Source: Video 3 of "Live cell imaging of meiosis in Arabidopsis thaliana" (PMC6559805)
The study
The authors set up long-term confocal imaging of male meiocytes inside intact anthers of isolated, living Arabidopsis flower buds. They score cell shape, microtubules, nucleus position, nucleolus position and chromatin over time, in wild type and in a meiotic cyclin mutant.

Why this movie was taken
It is the long wild-type reference recording. One field shows two anthers of one flower; the meiocytes lie in the central areas of the pollen sacs, in direct contact with tapetum cells. Magenta is tubulin (TagRFP), which shows microtubules and cell outlines; nuclei are recognised as areas without microtubules. Green is REC8-GFP, a meiotic cohesin subunit marking chromosomes in meiocytes. Blue is chloroplast autofluorescence, according to the caption, although some specks at the edges look green in the last frame. One focal plane was chosen per time point and drift was corrected. Frames are 10 min apart, except one 7 min step (1130 to 1137 min). The clock runs from 0 to 2127 min, counted from the start of imaging. The label under it (A0 to A12) is the authors' own stage label. Scale bar 10 µm.

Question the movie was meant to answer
How do the microtubules, nuclei, chromosomes and shape of the meiocytes, and the cells around them, change over time, and when?

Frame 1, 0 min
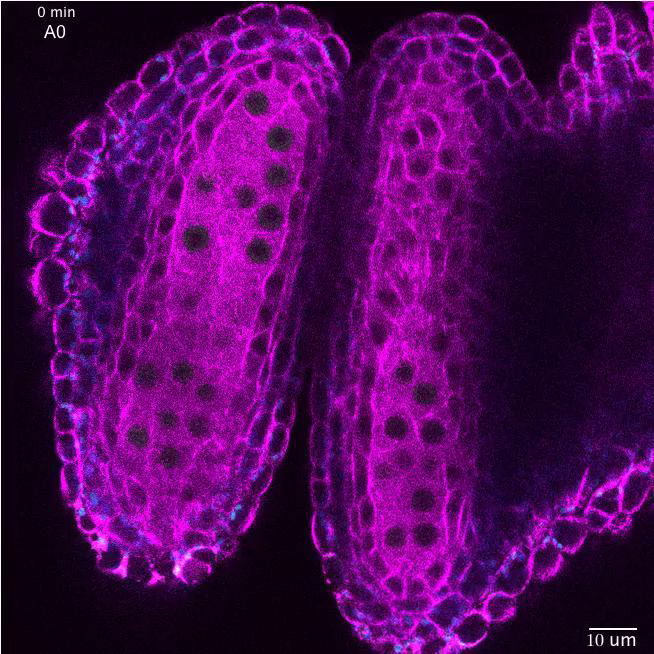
These are two anthers of one living flower, and in the pollen sacs male meiocytes prepare to divide. Around them lie the tapetum, which nourishes them, then thin wall layers and an epidermis of vacuolated cells whose tubulin is pressed into a thin rim. Normally a meiocyte replicates its DNA, loads REC8 cohesin to hold sister chromatids together, pairs and recombines its homologues, then divides twice to give four haploid spores. Microtubules must be rebuilt at each step, first around the nucleus and then as spindles and phragmoplasts, without centrosomes. The recording asks when these changes occur relative to nuclear position, chromatin and cell shape.

At the authors' A0 stage, the meiocytes are at or just before meiotic entry. Their tubulin fills the cytoplasm almost evenly, with no perinuclear arc or spindle, and the sacs look like a continuous mass in which borders between meiocytes are hard to trace. Close packing with little wall between the cells probably explains this. The nuclei are round, tubulin-free areas. REC8 is weak in them, but the best-sectioned ones already show it around a darker, roughly central spot, probably the nucleolus. No chromosome threads are resolved, so the chromatin is probably still uncondensed. All clearly sectioned meiocyte nuclei look alike, suggesting that the cells are roughly in step. Part of the second anther's sac shows smaller, outlined cells, probably tapetum cut by the focal plane.

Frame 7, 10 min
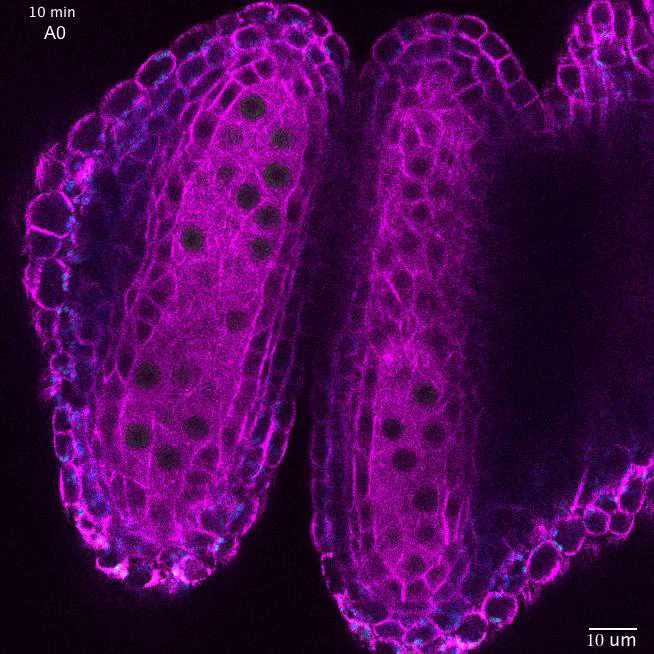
The meiocytes stay at A0, and nothing in these ten minutes shows a step into meiosis. Their nuclei remain round, with weak, diffuse REC8 and no threads, and tubulin still fills the cytoplasm without gathering around one side of a nucleus. This is expected if the cells are still in the long phase around DNA replication and cohesin loading, which takes many hours in Arabidopsis, although the movie cannot show replication itself.

Several nuclei have appeared, faded or changed apparent size in both anthers, and a wall now crosses what looked like one large epidermal cell. The epidermis, wall layers and meiocytes all changed together, so a slightly different optical section explains this better than nuclear movement or cell division; it probably also explains the dimmer tubulin. In this section, faint outlines separate some meiocytes, supporting the view that the sac is packed with individual cells. In the second anther, the patch of small outlined cells persists, still consistent with tapetum cut along its surface.

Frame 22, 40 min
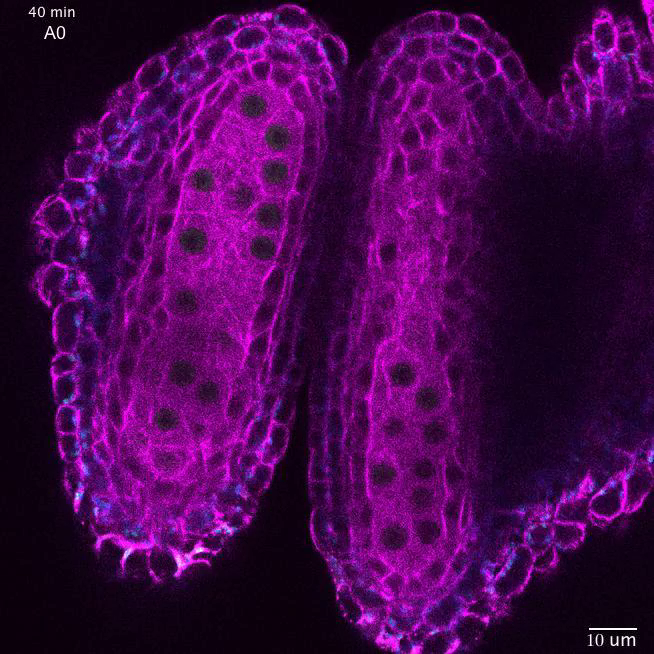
The meiocytes remain at A0, and over these thirty minutes they hold their state rather than advance. In the upper part of the first anther, a group of nuclei keeps nearly the same positions throughout, each still round, with weak REC8 and no threads. Tubulin still fills the surrounding cytoplasm evenly, so there is no sign yet of microtubules gathering on one side or of nuclei being displaced. These steady nuclei support the earlier view that the nuclei appearing and fading elsewhere reflect a shifting optical section.

In the second anther, more meiocyte nuclei are now in section, while the patch of small outlined cells has partly given way to short tubulin strands. These are probably cortical microtubules of tapetum cells grazed at their surface. Near the base of the first anther, a nucleus that carried REC8 at 20 to 30 min gives way to a pale disc inside a tubulin ring. The disc still holds faint REC8, so it is probably the edge of the same meiocyte nucleus rather than a tapetum cell preparing for mitosis.

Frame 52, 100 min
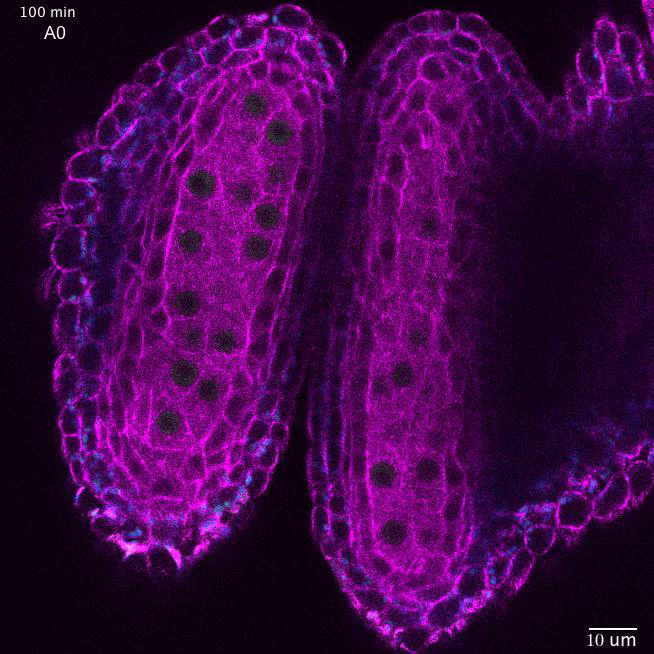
The meiocytes stay at A0 for another hour, so this phase is slow and outwardly quiet, as expected if the cells are still before or around DNA replication and cohesin loading. In the upper part of the first anther, most nuclei keep their places and remain round, with weak REC8 and no threads. Tubulin still fills the cytoplasm without an arc on one side of any nucleus.

Near the base of that anther, the grazed meiocyte nucleus returns as an ordinary REC8-positive nucleus ten minutes later, then fades again without forming a spindle, so only the optical section changed. By 100 min, borders between cells stand out around the lower nuclei, while several nuclei in the second anther have left the section. These changes came abruptly in the last ten minutes, along with a new epidermal pattern, so they reflect a different focal plane rather than meiocytes separating.

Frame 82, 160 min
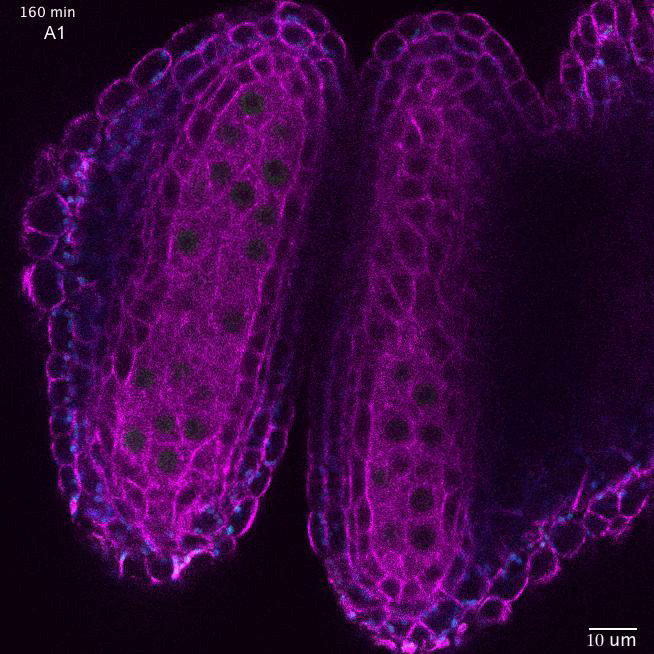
The meiocytes probably remain in very early meiosis or its preparation, although the authors move them from A0 to A1 at 130 min. No abrupt change in the cells marks that step. Just before and after it, the same nuclei sit in the same places, round, with weak REC8 around a central nucleolus and no threads, and tubulin still fills the cytoplasm evenly without an arc. Nucleolus position therefore does not explain the new stage, which probably rests on something not resolved here, such as cell shape. Chromosomes can begin reorganising before the microtubules visibly respond, but this movie does not yet show that.

The nuclear pattern holds until 150 min, then changes within ten minutes. A cluster of different nuclei appears near the base of the first anther, just as its epidermis also changes, so this is a new optical section rather than migration. In the upper second anther, the section now crosses angular, outlined cells, probably tapetum.

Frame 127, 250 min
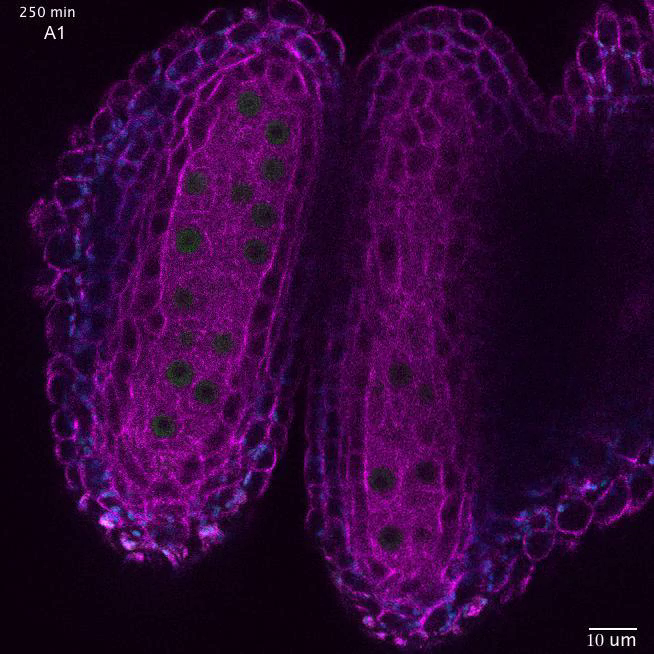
The meiocytes remain in early meiosis, and REC8 now gives a clearer view inside their nuclei. In the first anther, several nuclei show a REC8-positive nucleoplasm around a darker, roughly central spot, probably the nucleolus, from which chromosomal cohesin is largely excluded. The signal has no resolved threads, so the chromosomes are probably not yet condensed into visible axes. Elsewhere, Arabidopsis meiocytes keep a central nucleolus into early leptotene and carry it at the nuclear edge by late leptotene (PMC4203904); that shift is not evident here.

REC8 looks clearer, but the step came between 190 and 210 min, together with new nuclei and altered epidermal outlines. A more central section therefore explains much of it, although a slow cohesin gain is possible, since nuclear REC8 edges up while tubulin dims. From 210 to 250 min the same nuclei barely move, and tubulin remains spread through the cytoplasm without an arc, so the microtubules have not visibly reorganised.

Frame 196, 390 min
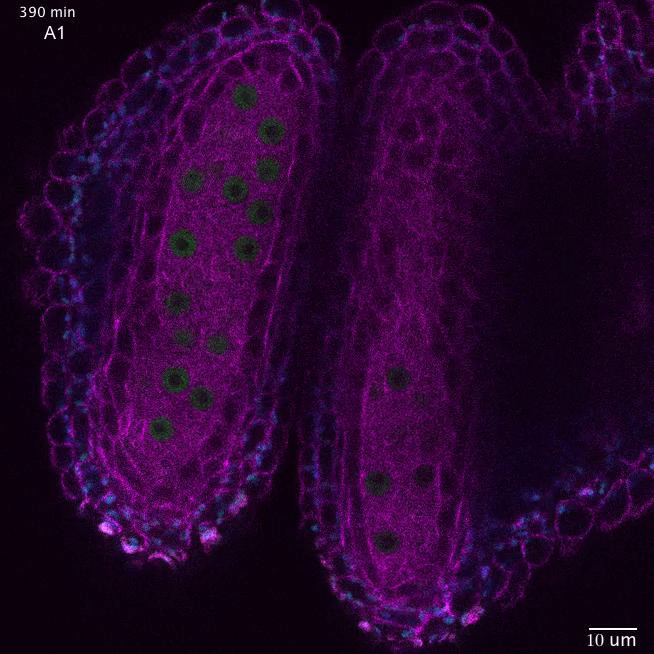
The meiocytes stay in A1 for more than two hours, holding a stable early-meiotic state in which REC8 cohesin is probably still accumulating. In the first anther, the same group of nuclei can be followed throughout. By 370 to 390 min many of them show somewhat stronger REC8 around the dark, still roughly central nucleolus, although tubulin has dimmed across both anthers. A generally brighter section therefore does not easily explain the gain, which supports the cohesin accumulation I only allowed for earlier. It remains modest, because individual nuclei fade and return as the section shifts, and the second anther's nuclei stay weak.

REC8 still forms no resolved threads, so chromosome axes are not visibly organised, and the nucleoli have not shifted to one side. Tubulin stays evenly spread with no perinuclear arc, and the nuclei keep their relative places. Any chromatin preparation here thus precedes visible rearrangement of the microtubules. The general tubulin dimming probably reflects imaging rather than microtubule loss, since the wall layers dim too.

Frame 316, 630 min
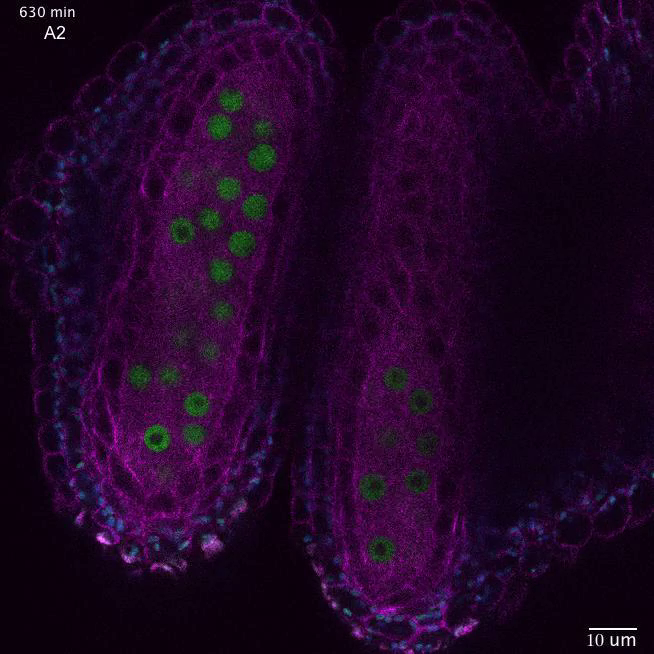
The meiocytes are clearly accumulating REC8 on their chromatin, and by the end of this interval their nucleoli start to leave the centre of the nucleus. In the first anther, the same nuclei kept their places until at least 590 min while their REC8 rose steadily from about 420 to 480 min, roughly doubling by 630 min even as tubulin continued to dim. A section shift cannot easily explain that rise. In other Arabidopsis meiocytes, about seven hours of G2 separate DNA replication from leptotene (PMC4203904), so this REC8 probably builds up during G2 and early leptotene rather than during replication, which is not visible here.

At 590 to 610 min REC8-free notches appear at the rim of several nuclei whose nucleolus had been central, so the shift has begun. By 630 min, now labelled A2, different nuclei are in section and most lack a dark centre; the lowest bright nucleus still has one, so the cells are not perfectly in step. In the second anther, well-sectioned nuclei gain REC8 too but remain weaker and keep central nucleoli, which fits slightly later development, although greater depth could weaken the signal.

REC8 still forms no resolved threads, and tubulin forms no arc, so cohesin accumulation and nucleolar movement precede visible microtubule reorganisation.

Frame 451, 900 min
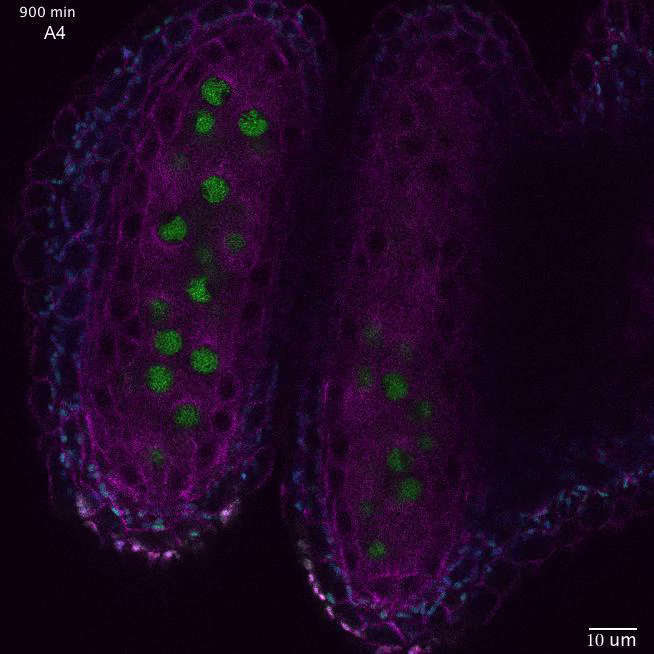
The meiocytes move through leptotene: their nucleoli finish shifting to the nuclear edge and their REC8-bearing chromatin begins to form axes. In the first anther, almost every sectioned nucleus has lost its central nucleolus by 650 to 670 min, and REC8-free notches indent many rims from then on. No section through a nucleus with a central nucleolus would give an edge notch, so the shift is secure. A peripheral nucleolus marks late leptotene in other Arabidopsis meiocytes (PMC4203904). The second anther follows by roughly 100 min, with central nucleoli at 640 min and edge notches by 740 to 820 min.

REC8 peaks around 720 min and turns from smooth to grainy, most clearly from 810 min, in the span when the authors' label goes from A3 to A4. The grains are probably unresolved, shortening chromosome axes; the slow fading after the peak is probably bleaching.

From about 830 to 900 min faint tubulin crescents begin to hug one side of a few first-anther nuclei, the earliest hint of microtubule polarisation, some four hours after the nucleoli began to move. The surrounding tapetal nuclei remain REC8-free, consistent with its meiocyte-specific role.

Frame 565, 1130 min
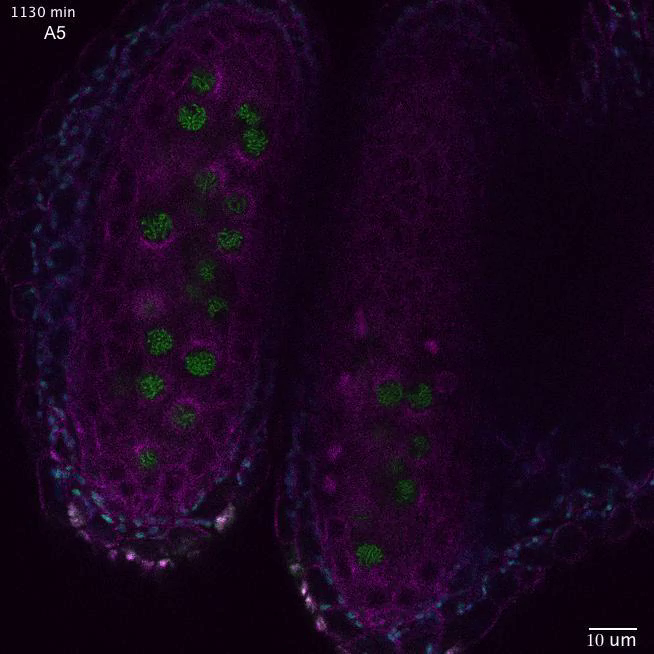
The tapetum divides in a rapid, ordered wave while the meiocytes advance through early prophase, probably zygotene. Tubulin rings appear around tapetal nuclei near the first anther's upper end at 1000 min, and compact, tubulin-rich, REC8-free spindles at 1010 min. In the first anther division passes down the outer flank until about 1060 min, round the base, then up the flank facing the second anther by 1100 min; a few cells divide out of order. In the second anther it runs from the upper end toward the base from 1050 min, at about 50 µm per hour. Each spindle lasts only 20 to 30 min. A spreading or graded cue is likely, though the movie cannot identify it. In Arabidopsis, tapetal cells become binucleate mainly between zygotene and pachytene (PMC4203904), probably raising their nutritive capacity; that outcome is not resolved here.

The meiocytes' REC8 grains become short threads, consistent with organised chromosome axes. Their tubulin crescents, only faint before, are plain on one side of several first-anther nuclei by 940 to 1000 min and strengthen to 1130 min. Microtubule polarisation thus precedes the tapetal wave.

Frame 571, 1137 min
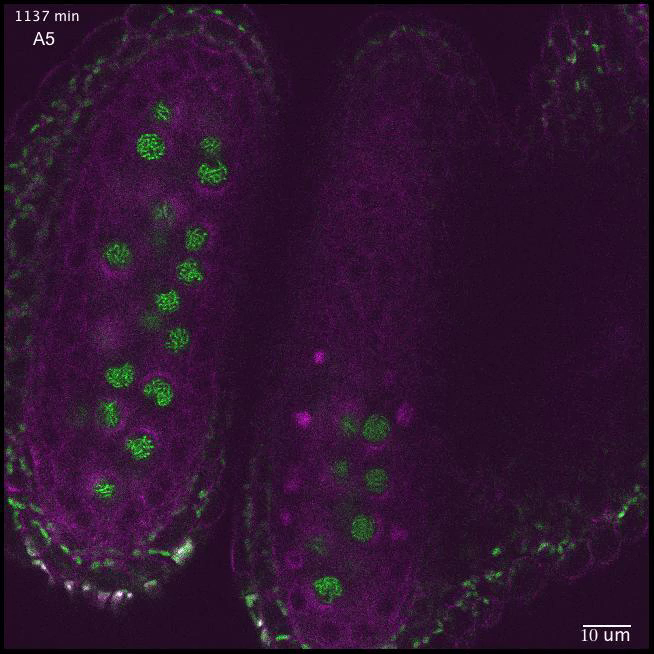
The meiocytes stay in the same early-prophase state, as expected over only seven minutes, while tapetal mitosis continues in the second anther. In the first anther, the nuclei keep their relative arrangement despite a shift of the whole field. Their REC8 threads are sharper and brighter, but the recording settings changed here and chloroplasts in the wall now show in the REC8 channel, so this is not sudden cohesin loading or axis formation. Nucleolar notches still indent several nuclei. Tubulin crescents persist beside some of them under the new settings, which supports early microtubule polarisation.

In the second anther's tapetum, one tubulin ring along the flank becomes a filled patch, perhaps a nucleus with perinuclear microtubules entering spindle formation. One spindle fades higher up, while a new ring and patch appear nearer the base. This fits the wave's continued advance, although a slightly different section could contribute, since some neighbouring meiocyte nuclei also change in brightness.

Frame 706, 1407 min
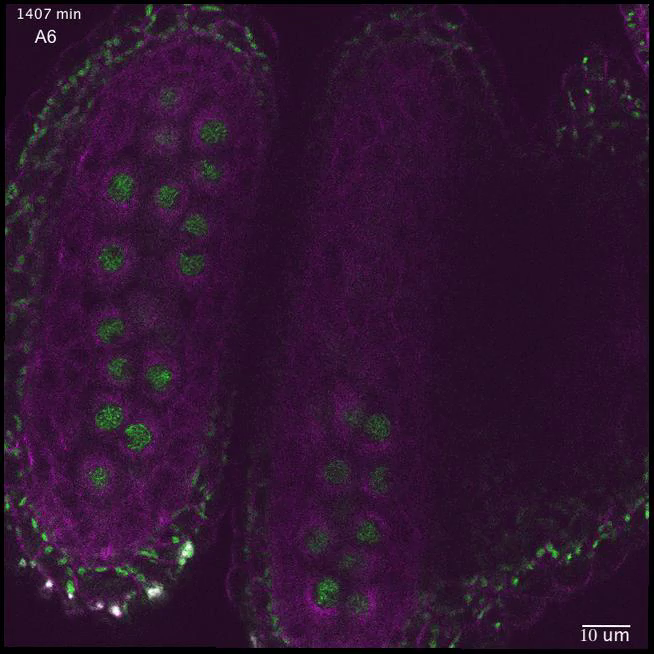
The meiocytes settle into a slower stretch of prophase, probably late zygotene to pachytene, in which microtubules gather around their nuclei. The one-sided tubulin crescents are strongest at about 1200 to 1300 min, then spread around the nucleus, covering roughly two thirds of a typical first-anther nuclear rim by 1320 to 1407 min. Crescents also flank second-anther nuclei by 1177 min and later become halos, so it follows with a lag. In other species, cytoskeletal forces passed through the nuclear envelope move chromosomes during pairing (PMC11252379), but pairing cannot be seen here.

The nuclei largely keep their arrangement from 1267 min, and some still show nucleolar notches. REC8 remains on a thread-like network, finer and dimmer by 1407 min; this gradual fading is probably bleaching or depth, since chromosome arms normally retain some cohesin until anaphase I.

The tapetal wave finishes: spindles reach the second anther's base at 1167 to 1187 min, with last tubulin-rich patches there until about 1237 min. Tapetal nuclei return to dark, REC8-free discs, although binucleate cells cannot be confirmed. One compact, REC8-free tubulin body then appears near the first anther's base from about 1377 min, outside the meiocytes, perhaps a late tapetal or wall-cell division.

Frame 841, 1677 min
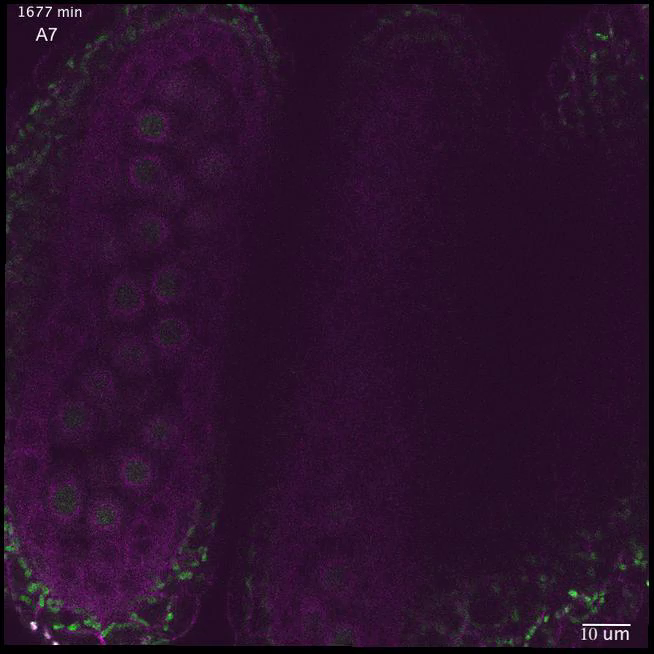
The meiocytes complete a microtubule cage around each nucleus, probably in pachytene, and may be nearing diplotene by the end. The halos become nearly closed by about 1440 min and closed rings in most well-sectioned first-anther nuclei by 1500 min, losing their one-sidedness; rings still surround the best-sectioned nuclei at 1677 min (A7). Because overall tubulin dims while the rings stand out, microtubules have probably been redistributed from the cytoplasm, holding the nucleus and prefiguring the later spindle. Dark gaps also widen between neighbouring meiocytes, suggesting that the cells are rounding up and separating, perhaps as callose builds up between them.

REC8 dims gradually and its threads blur, so neither synapsis nor cohesin loss can be inferred; bleaching and depth are likelier. Different nuclei at 1587 and 1677 min reflect new sections, since the earlier pattern returns at 1627 min. The second anther is faint, but some of its nuclei still show similar rings through 1677 min.

The compact tubulin body near the first anther's base persists in the same place until about 1517 min, some two hours in all. That is far longer than a tapetal spindle in the earlier wave, so it is probably a delayed or stalled division, or not a mitosis at all. A smaller body shows on the outer flank at 1437 to 1467 min.

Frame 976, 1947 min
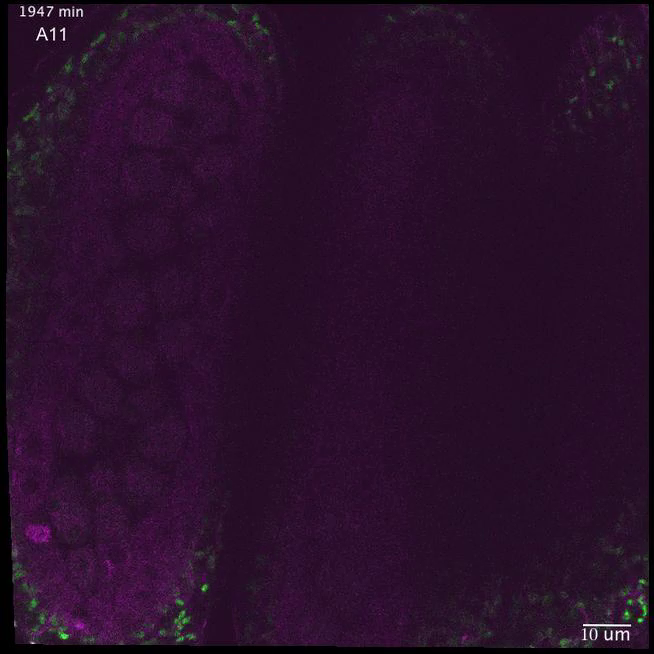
The first anther's meiocytes complete both meiotic divisions nearly in step, in under three hours rather than the day that prophase took. At 1707 min the perinuclear cages tighten into thin, bright, closed rings. At 1717 min REC8 is clumped inside the remaining rings while other cells already have compact tubulin masses; by 1727 min all have first-division spindles, so nuclear envelopes break down within about 20 min. Faint REC8 stays on these spindles until 1747 min and is lost by 1757 to 1767 min, consistent with cohesin removal at anaphase I, although bleaching and a new section could contribute. From 1777 min tubulin is diffuse, and by 1807 to 1817 min small rings mark new interkinesis nuclei. Second-division spindles, many in pairs, appear at 1827 min and persist to 1867 min.

By 1877 min the spindles have disassembled, leaving rounded cells with dark gaps around them, probably callose. Some cells hold several small tubulin-free spots, probably spore nuclei sharing one cytoplasm, but walls are not resolved.

The second anther follows about 50 min later: closed rings until 1757 min, spindle-like masses at 1777 to 1817 min, diffuse tubulin, then paired bars at 1877 to 1907 min. Isolated tubulin-rich bodies outside the meiocytes at 1787 to 1817 min and on a flank at 1937 to 1947 min are probably late tapetal or wall-cell divisions.

